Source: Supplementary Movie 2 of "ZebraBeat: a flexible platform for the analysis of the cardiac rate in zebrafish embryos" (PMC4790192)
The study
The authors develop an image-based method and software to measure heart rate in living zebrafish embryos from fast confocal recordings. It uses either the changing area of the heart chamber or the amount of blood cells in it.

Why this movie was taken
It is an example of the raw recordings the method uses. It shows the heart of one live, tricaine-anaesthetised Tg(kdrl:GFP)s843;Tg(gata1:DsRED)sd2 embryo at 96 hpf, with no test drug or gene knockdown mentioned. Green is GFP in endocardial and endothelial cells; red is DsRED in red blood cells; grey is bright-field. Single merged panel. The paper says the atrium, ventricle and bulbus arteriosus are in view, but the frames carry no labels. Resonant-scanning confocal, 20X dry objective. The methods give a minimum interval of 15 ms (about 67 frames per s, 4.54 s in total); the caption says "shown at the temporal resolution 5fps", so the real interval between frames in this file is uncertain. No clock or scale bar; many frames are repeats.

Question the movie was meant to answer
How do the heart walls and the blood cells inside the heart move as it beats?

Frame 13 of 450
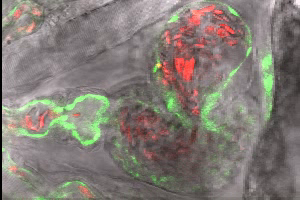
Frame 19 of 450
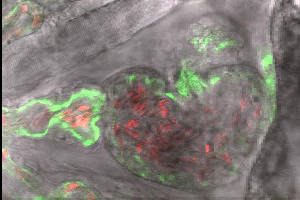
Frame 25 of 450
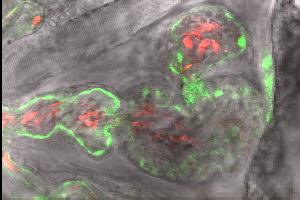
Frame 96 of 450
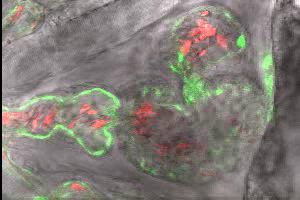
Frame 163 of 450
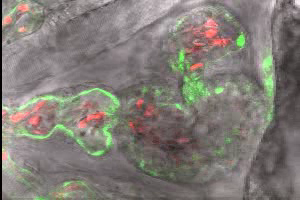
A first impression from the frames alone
Ventricular pocket that stays nearly free of erythrocytes during filling. Frames: in filling views (13, 39, 64, 90, 154, 179, 205, 320, 345, 435) erythrocytes crowd the outlet side and the wall facing the canal, while the centre of this lobe is almost bare. Inference: the inflow jet bypasses it, leaving plasma-rich or slowly exchanged fluid and perhaps a different shear on local endocardium. Out-of-focus or wall tissue in the plane is the main alternative.

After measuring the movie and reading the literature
A heart pocket that few blood cells reach
In one optical plane of one four-day-old zebrafish larva, as the ventricle filled, red blood cells packed the side near the exit and lined the floor, while the middle of the corner behind the inlet valve held few of them in all 22 images measured.

Limits first: no plasma tracer, no neighbouring plane and no velocity vectors exist here, so the cause of this pattern cannot be tested. It is one plane of one larva.

The pattern itself is there. As the ventricle fills, red cells crowd the outlet side and line the floor, while the lobe core beside the atrioventricular valve stays sparse: less red than the outlet side in 22 of 22 late-filling images and less than the floor in 22 of 22, over about 18 beats. Pooled over diastole, red covers 3.4% of the core, 44.7% of the outlet side and 32.2% of the floor. The contrast with the far-wall rim is weaker, 15 of 22, and vanishes at a very low threshold. Nor is the pocket bare: 23 of 44 filling images have a red object in it.

Are the missing cells just out of focus? Transmitted light integrates through depth. During filling the outlet side and floor darken by 15-17 levels and the rim by 7-10, but the core by none (+1.1, interval -0.5 to +2.3, 19 beats). That disfavours a normal column of cells. Two results limit it. The core does darken later, to 109-110 from 115-117 in systole, when tight-core red also peaks. And boxes near the valve brighten on filling even where cells pass, so contrast is not blood alone.

Red peaks in the jet, then the floor, then the far wall (0.48, 0.67, 0.78), which fits inflow directed away from the lobe. It does not show a stream running round the core: right floor, rim and core overlap in time, and the lower rim gains cells early. I put the bypass reading at about 50%. The main rival, about 38%, is anatomy: face-on endocardial GFP in systole shows the plane runs near this lobe's wall, so the lumen may be shallow. GFP leaves in diastole and texture repeats poorly, which argues against solid tissue only. Slow exchange and altered shear are unsupported; GFP entering the core in systole (17.3% v 0.1%) hints at partial emptying each beat.

The source paper counts blood per chamber and, in the passages and Figs 1, 2 and 7 opened, does not mention this. Fig 1B, seemingly another embryo or plane, has only a smaller sparse patch. No other opened movie can test it.

The nearest paper opened, PMC9203006, already simulates reversing flow in the apical cavity behind the inlet. What is left is a measured cell-poor zone in a similar place, in one fish: modest, and settled only by a plasma tracer with volumetric imaging.

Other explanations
1. WALL OR TRABECULAR TISSUE, OR A SHALLOW LUMEN HERE (about 38%). For: scattered face-on GFP in the lobe in systole puts the plane near its endocardium; a thin lumen would hold few cells and darken little; faint striations radiate from the valve in averaged bright-field. Against: GFP leaves in diastole, red cells lie below and on the far side, some lie inside, texture repeats poorly. Solid tissue is unlikely; a shallow space is not excluded.
2. CELLS PRESENT BUT OUT OF FOCUS (about 7%). For: single confocal plane; the core does darken late. Against: no net darkening in the filling window while the sparse rim darkens by 7-10 levels. Limited by non-blood brightening near the valve.
3. RED DETECTION FAILURE FROM DEPTH, SHADOW OR COMPRESSION (about 3%). Against: red is detected on both sides and GFP within the core.
4. MOTION BLUR (about 2%). Against: the valve jet is visible, 51.8% in its peak phase bin.

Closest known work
NEAREST: PMC9203006 (opened), CFD of the zebrafish embryonic ventricle. Same: singles out the apical cavity opposite the outflow tract, 'behind the ventricular inlet and far from the ventricular outlet', with reversing flow, high oscillatory shear and weak inner-curvature shear between apex and inlet; also reports red cells not entering trabecular spaces. Differs: single-phase simulation, blood cells assumed present in the main chamber. LEFT AS NEW: only a phase-averaged erythrocyte map with a cell-poor zone in a place like that, in one plane of one larva.
PMC6463151 (opened): 2D CFD; intracardial vortices at higher Re or in pulsed flow, slower flow between trabeculae. No measured erythrocyte map in the passages read.
PMC8284633 (opened): 3-5 dpf volumetric imaging of gata1a:dsRed cells; 81 trajectories from valve to outflow summarised as a centreline. No empty pocket named in the passages read.
PMC3790852 (opened): 3-6 dpf bright-field erythrocyte PIV; red cells separate into two groups as the outlet valve closes; filling largely out of plane. No pocket in the passages read.
PMC5679653 (opened): wall shear from light sheet plus CFD; no cell distribution in the passage read.
PMC3751826 (not opened; abstract): 2D CFD validated by PIV.

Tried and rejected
Strict exclusion ('bare'): rejected, objects in the core in 23/44 images. A stream running floor to right floor to far wall round the core: not resolved, timings overlap and the lower rim fills early. Normal cell density out of focus: not favoured in the filling window, but the core darkens later. Fully static tissue: not favoured by texture. Bleaching or splices: two dim images, index 20 and 44, excluded from region measurements but not from the first phase maps. Residence time and shear: not measurable. Searches for an erythrocyte-poor apical pocket gave no direct report.

